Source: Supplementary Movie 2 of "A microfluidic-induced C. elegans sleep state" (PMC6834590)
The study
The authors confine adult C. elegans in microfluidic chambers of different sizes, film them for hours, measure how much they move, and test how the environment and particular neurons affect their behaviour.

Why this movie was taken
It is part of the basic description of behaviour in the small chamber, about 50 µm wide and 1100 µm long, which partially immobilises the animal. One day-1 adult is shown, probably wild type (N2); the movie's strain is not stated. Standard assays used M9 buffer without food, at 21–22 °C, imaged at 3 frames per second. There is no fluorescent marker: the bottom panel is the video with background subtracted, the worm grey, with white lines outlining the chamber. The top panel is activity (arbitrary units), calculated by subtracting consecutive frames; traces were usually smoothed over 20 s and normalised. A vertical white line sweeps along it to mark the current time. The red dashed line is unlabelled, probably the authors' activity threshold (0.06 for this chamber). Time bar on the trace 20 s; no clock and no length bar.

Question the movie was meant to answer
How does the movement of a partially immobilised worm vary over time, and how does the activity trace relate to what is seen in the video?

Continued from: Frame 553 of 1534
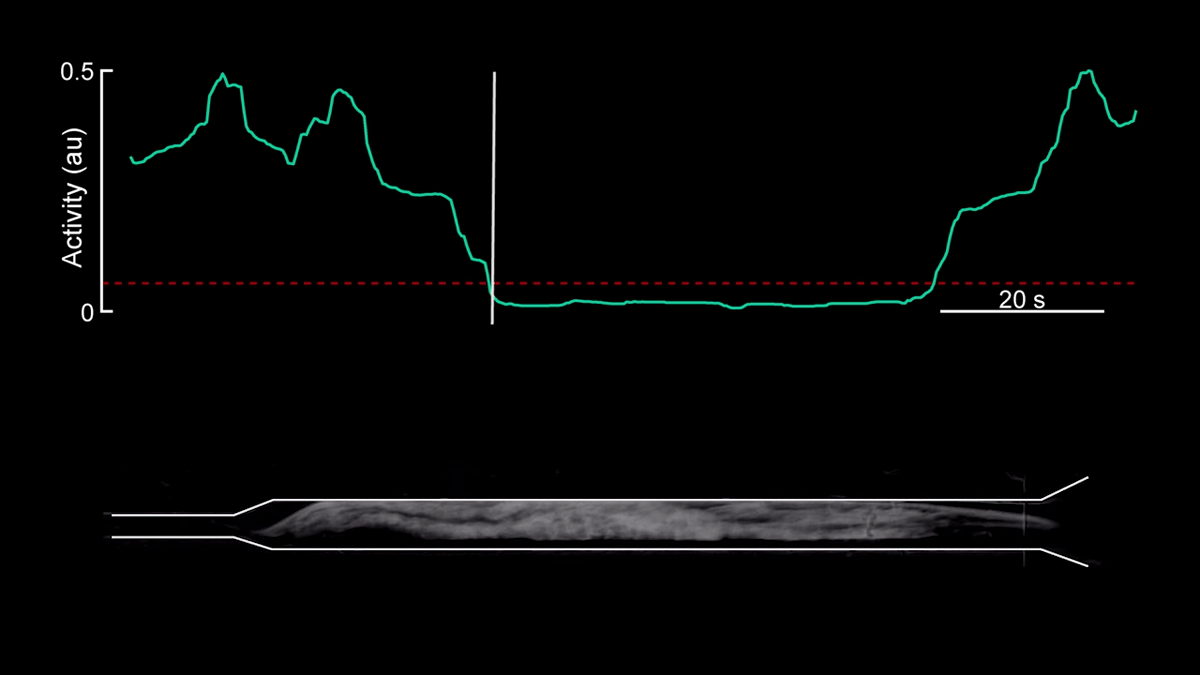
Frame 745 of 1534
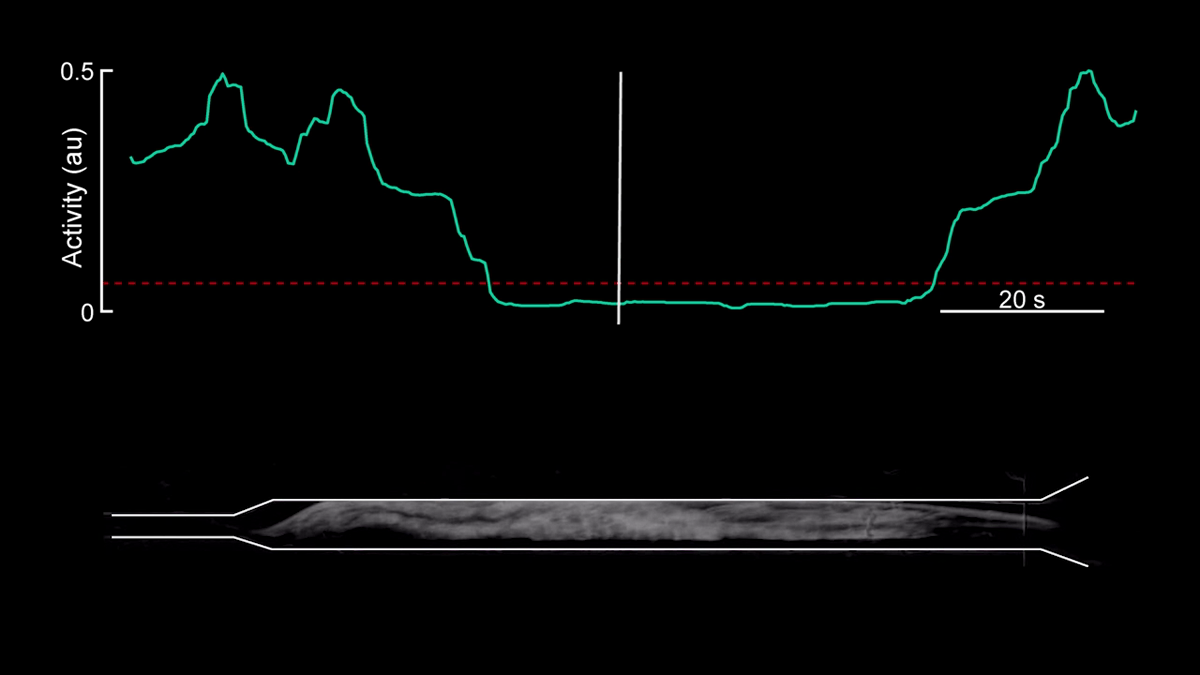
The worm stays quiescent: over about 15 s of trace time, the tail and trunk hold the same posture, and the internal texture does not visibly shift. This is much longer than any earlier lull, so an ordinary gap between strokes is now unlikely. The head still has room to bend at the flare yet makes no strokes, only one very small sideways shift about 8 s into the interval. That again points to loss of phasic motor drive along the whole body rather than obstruction by the walls.

Activity settles at about 0.01–0.02, well below the probable threshold. Its slight rise partway through comes with the head's small shift, so it may be real movement rather than noise. The gentle bend persists without relaxing, so walls, passive stiffness or residual muscle tone may hold it. In other work, activating RIS freezes the body in its current posture while muscle tone is kept (PMC6736843), so sustained inhibition by RIS would fit. Stillness alone cannot establish sleep, because responsiveness is not tested here.

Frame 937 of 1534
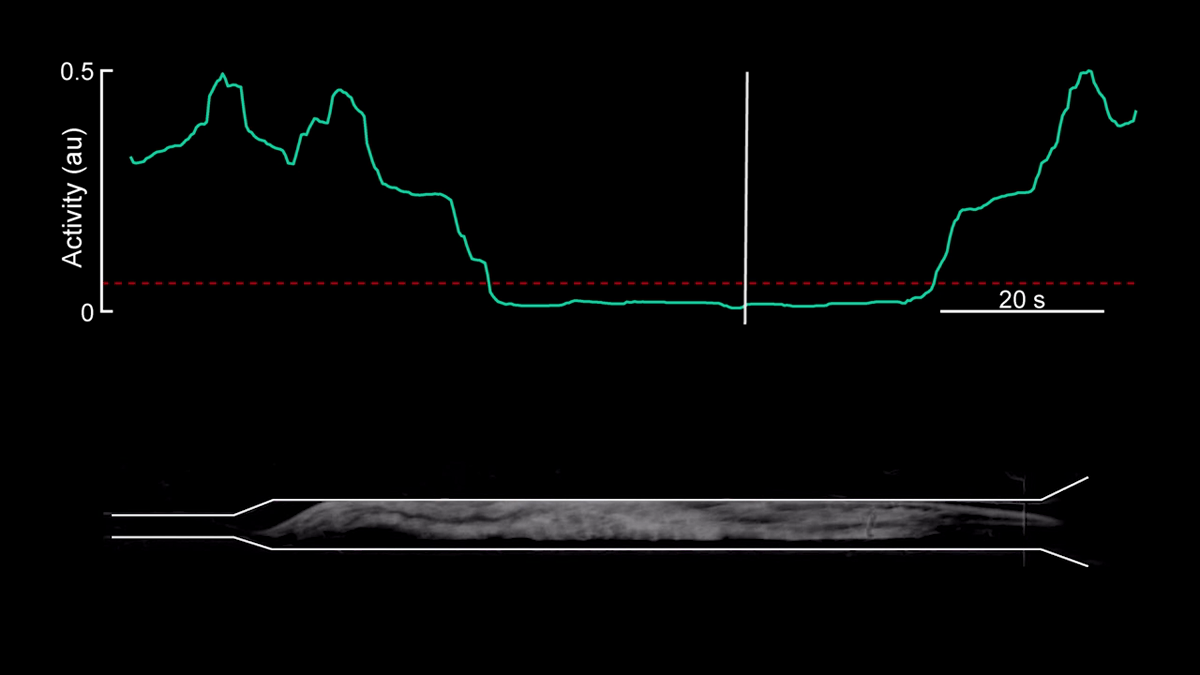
The worm remains quiescent for another 15 s or so of trace time, with its locomotor circuit producing no bending strokes. The trunk and tail have now been still for about 31 s, so the stop behaves like a maintained state rather than a long gap between strokes. The head shifts slightly sideways about 5–6 s into the interval, and faintly again near the end, without changing its gentle bend. The rear of the body also creeps headward by a tiny amount, far below 1% of body length. That drift fits slow passive relaxation or a slow change in muscle tone better than a motor command, whereas the head shifts may be weak twitches.

Activity stays near 0.02, and its brief dip to about 0.01 and return match no change in posture. Continued inhibition by sleep-active neurons such as RIS would explain why the head also makes no strokes. A sustained lack of excitatory drive to the motor neurons would look the same.

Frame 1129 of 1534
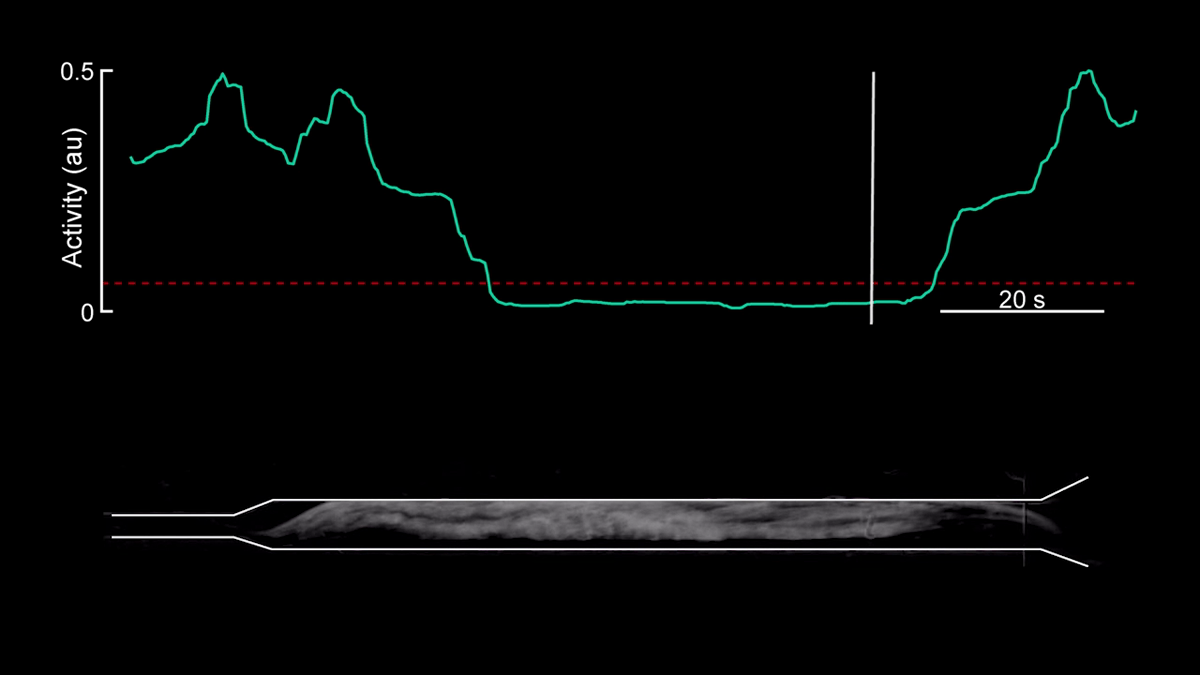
The worm's trunk and tail stay quiescent, but its motor circuit now produces isolated head bends. After about 7 s of this 15 s interval, roughly 38 s into the stop, the head first lifts straighter, then bends toward the opposite wall within 2 s, and the neck and front of the trunk shift with it. The head straightens again and makes only smaller movements, then curls sharply toward the same side in the final second. Between bends it is nearly still, and the mid-body and tail keep their posture throughout.

These bends are far larger and faster than the earlier creep, so they are probably one-sided muscle contractions rather than relaxation. Inhibition may be lifting from the head first, or these may be twitches within quiescence. In freely moving adults, momentary twitches occur during sleep bouts without ending them (PMC7939084). In other work, RIS is needed mainly to quieten the head (PMC7252393), so weaker RIS output is one possible cause.

Activity nevertheless stays near 0.02, so the trace is insensitive to brief, local movements, as a median-like filter would be.

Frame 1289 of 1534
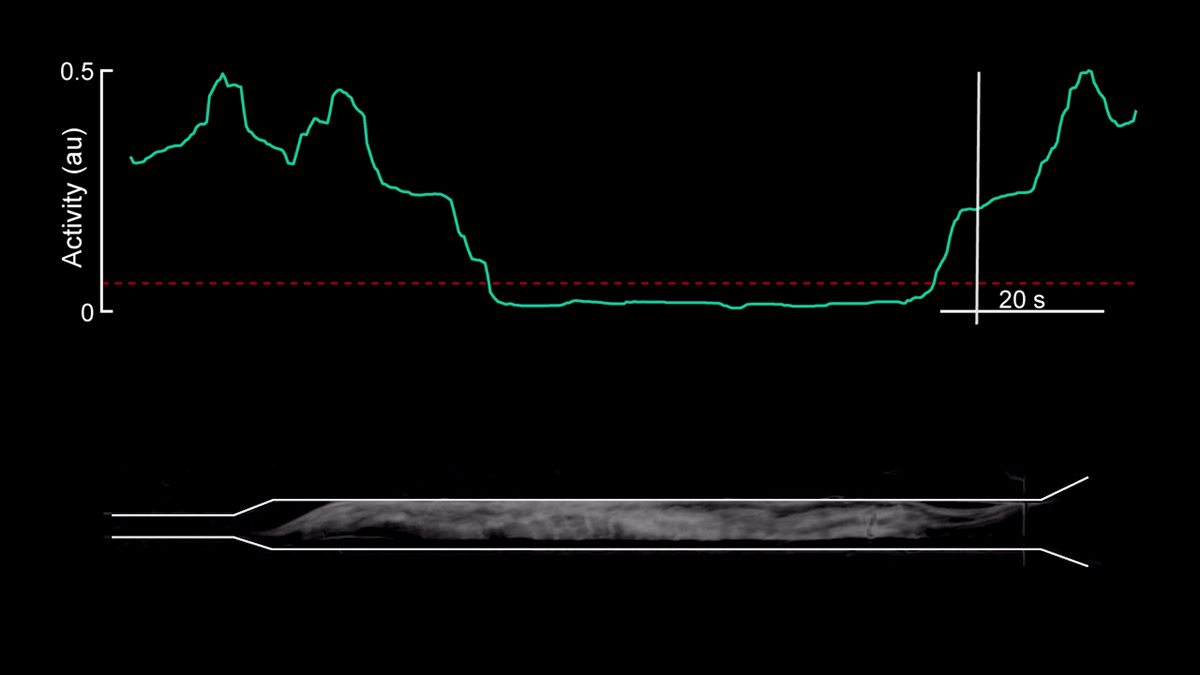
The worm's motor circuit is coming back on, so the quiescence is reversible. Over about 13 s of trace time, the head first unbends and stays nearly quiet for some 7 s, so the bend just before was a separate twitch and not yet sustained waking. From roughly 8 s its tip turns the other way, and it finishes withdrawn and hooked against the opposite wall. This full reversal of curvature needs excitation to shift to the other muscle side. The tail hardly moves, and trunk texture shifts clearly only in the last moments, so visible movement returns first at the head, although muscles elsewhere may be pushing unseen against the walls.

Activity crosses the probable threshold at about 7 s, ending roughly 54 s below it, and reaches 0.21, well short of its earlier peaks. This staged recovery could reflect waning sleep-neuron inhibition or returning excitatory drive, but smoothing also rounds the rise. No applied stimulus is visible, so the waking may be spontaneous.

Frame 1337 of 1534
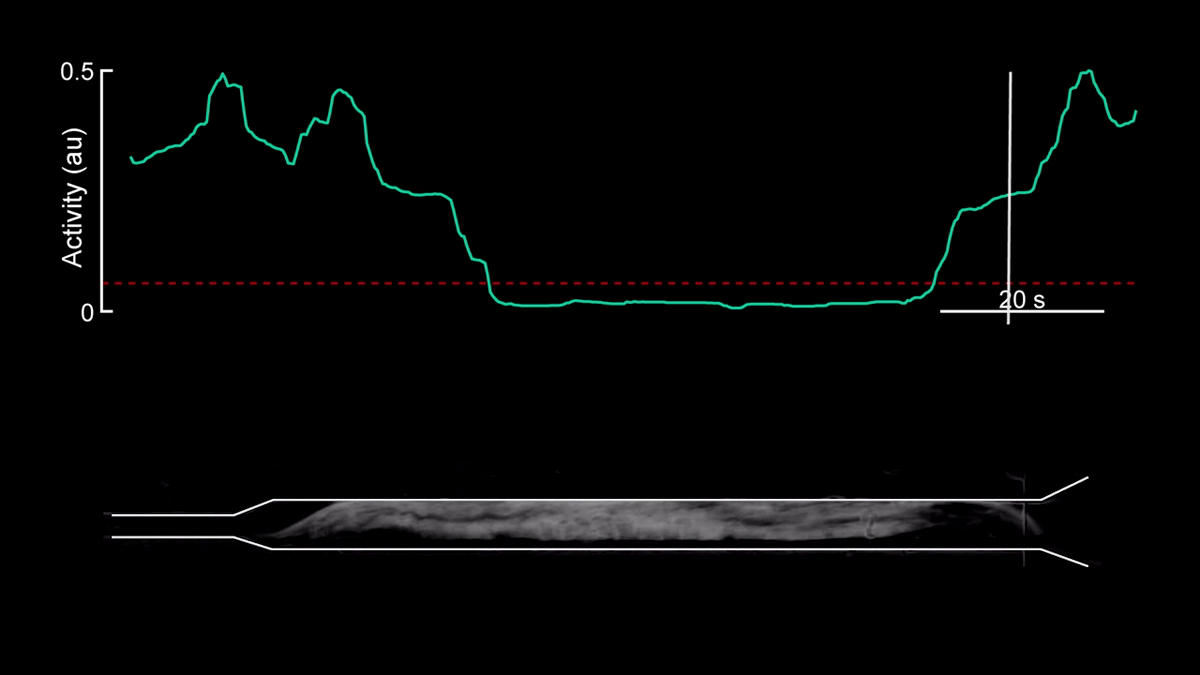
The motor circuit has re-engaged the trunk, and alternation between the two muscle sides is returning at the head, which strengthens the reading that the quiescent bout has ended. Throughout about 4 s of trace time, trunk texture rearranges as strongly as before the stop, and the rear of the body shifts headward by about 1% of body length. The head first holds its bend against one wall for roughly 2.5 s with only small shifts. In the last second or so it straightens into the flare and arches toward the other wall. Straightening alone could be relaxation, but the opposite curvature suggests that excitation has passed to the other muscle side. Because the trunk moves while the head is still holding, it is not simply being pulled along by a head stroke.

The worm gains little net travel. Activity rises from about 0.21 to 0.24 during this time, a smaller rise than the renewed trunk movement would suggest, probably because smoothing mixes in quieter moments.

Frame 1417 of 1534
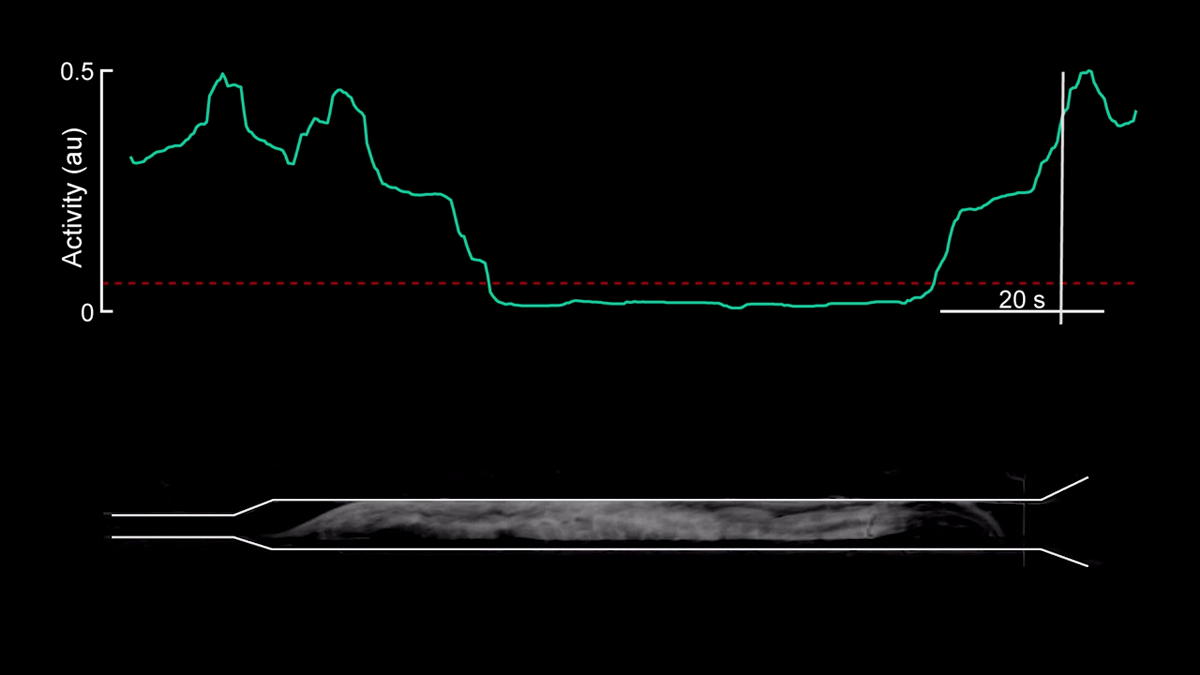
The motor circuit remains switched on, with the head making one strong stroke and then holding it while the trunk keeps working. Over about 6.5 s of trace time, the head keeps its arch across the channel and withdraws from the flare mostly within the first 2 s, then shifts only slightly. Sustained one-sided contraction probably deepens and maintains this bend, although the walls could also hold it in place. Trunk texture goes on rearranging in separate bursts, including during the head's hold, so recovery is not just a string of head strokes.

The rear of the body edges headward by less than 1% of its length while the head draws back, so the worm is mainly bending and shortening rather than sliding as a whole.

Activity stays near 0.24 during the main withdrawal, then rises to about 0.41. The head's posture changes little during that rise, but continued trunk movement, together with smoothing over neighbouring strokes, can account for it.

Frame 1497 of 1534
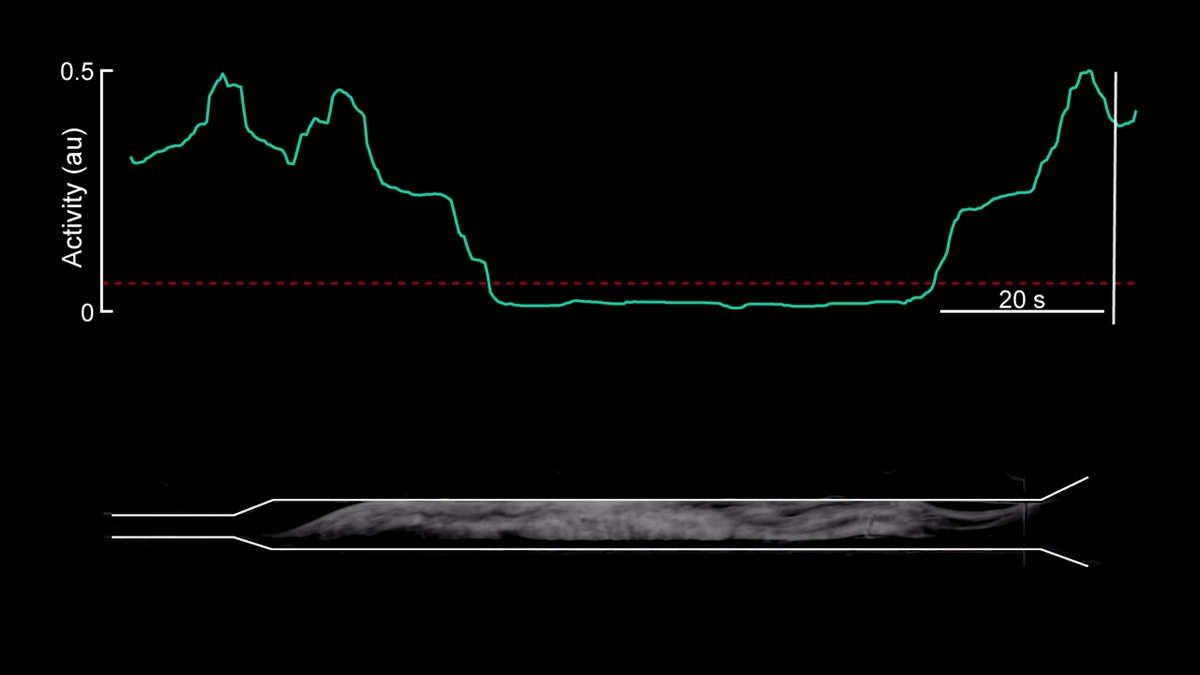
The worm's locomotor circuit is fully active again and has resumed alternating bends. Over about 6 s of trace time, the slender end first holds its arch, hooking and withdrawing a little more by about 2 s. It then extends toward the flare, and in the last 2 s or so its tip swings up to the opposite wall, reversing the curvature. Extension alone could be elastic release, but the opposite bend probably needs excitation to shift to the other muscle side. Texture in the adjoining trunk rearranges while the end at the narrowing stays put, so this is mostly local bending and lengthening, with little net travel.

Activity peaks near 0.50 as the extension begins, matching the peaks before quiescence about 19 s after crossing the probable threshold, then falls to about 0.39 while the flip is still under way. That decline therefore does not signal a new stop. Full recovery argues against injury or muscle exhaustion and favours a reversible switch in motor drive, though its neural source remains unseen.

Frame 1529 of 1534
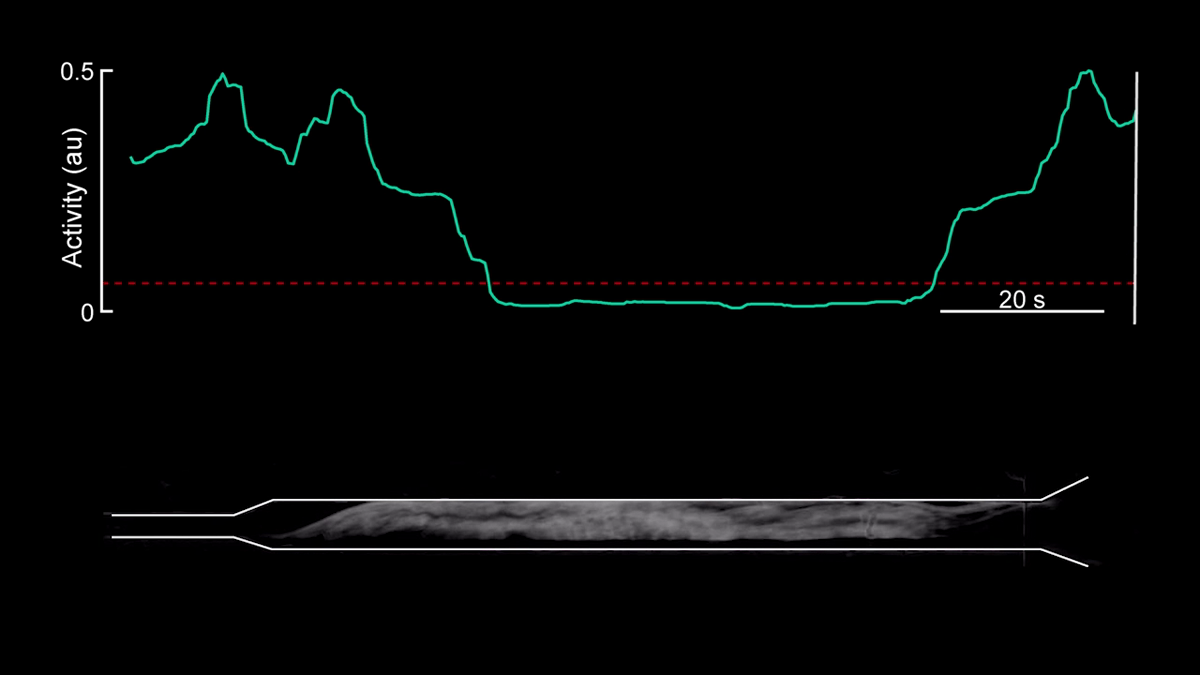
The worm's motor circuit stays active to the end of the movie, with no sign of a second stop. Over about 2.5 s of trace time, the head loses its sagging bend, straightens against the wall its tip had just reached, and extends slightly into the flare. The trunk moves with it: all along its length it shifts headward by a little under 1% of body length, so this is a small forward slide and not just lengthening of the head. One-sided contraction may be relaxing at the head while the trunk pushes, or excitation may be moving along the body toward the next bend; there is no new flip to decide.

Activity rises from about 0.39 to 0.41, consistent with the earlier dip being a fluctuation within the active state. The smoothed trace therefore reports the state over many seconds better than single strokes.

One whole-body stop followed by full recovery, with no visible stimulus, fits spontaneous switching between active and quiescent states. A single bout cannot show how often this happens, whether it is sleep, or which neurons impose it.

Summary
A worm's locomotor circuit alternates contraction of opposing body-wall muscles. In this narrow chamber that effort becomes local bends and slides of at most 2–3% of body length. The whip-like tail lies at the narrowing and the head near the flare. The worm first slid slightly forward, then back, while its head bent to one side and then the other; activity peaked near 0.49 at about 11 s. The trunk kept rearranging strongly until about 37 s. It then quietened, the head and tail made smaller movements, and the whole body stopped at about 44 s, as activity crossed the probable threshold. Trunk and tail then held still for almost a minute. The head made only tiny shifts until isolated bends at about 83–85 s and 91 s. Sustained head bending returned at about 98 s, when activity recrossed the threshold, and the trunk rejoined at about 103 s. Activity peaked near 0.50 at about 117 s, and the movie ended at about 123 s with the worm active. This is a reversible switch in motor output, with no visible stimulus. Sleep-active neurons such as RIS could impose it, but no neuron is seen here.

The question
The movie partly answers it. It clearly shows that movement is not steady: the worm alternates between an active state and a quiescent bout, below threshold for about 54 s, then recovers. Its first 38 s or so are whole-body stillness apart from tiny head shifts. Frames 1–497 show activity and slowing, 553–1129 the stop and isolated head bends, and 1289–1529 recovery. The trace reports these states well, near 0.2–0.5 when active and 0.01–0.02 when still. It does not follow single strokes: it falls from 0.45 to 0.24 while the trunk is still moving strongly (frames 329–449) and stays flat through the head bends of the bout (1129). It resembles frame-to-frame movement smoothed over roughly 12–24 s, which explains much of this. One bout in one worm cannot show frequency or typical duration. Responsiveness was not tested here, so this movie alone cannot establish sleep.

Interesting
The trunk fell quiet several seconds before the head and tail, and rejoined about 5 s after sustained head bending and about 20 s after the first isolated head bend. Inhibition might be weaker or lift earlier at the head; in other work RIS mainly quietens head movement (PMC7252393). But the flare also gives the head more room, so confidence is low. Reversing the worm's orientation and calcium imaging of muscle along the body would separate these.

The trunk and tail kept their posture, and the head kept a gentle bend, through most of the stop. In other work RIS activation freezes posture while muscle tone is kept (PMC6736843), but passive support by the walls would look the same. Muscle calcium imaging, or optogenetic inhibition of motor neurons during a bout, would test this.

Brief head bends within the bout did not end it at once. They could be twitches like those reported during adult sleep (PMC7939084), or failed exits as inhibition wanes. Confidence is low from one bout. Imaging RIS and other sleep-active neurons across many bouts, comparing mutants lacking them, and testing responsiveness to a touch or light stimulus would distinguish these.

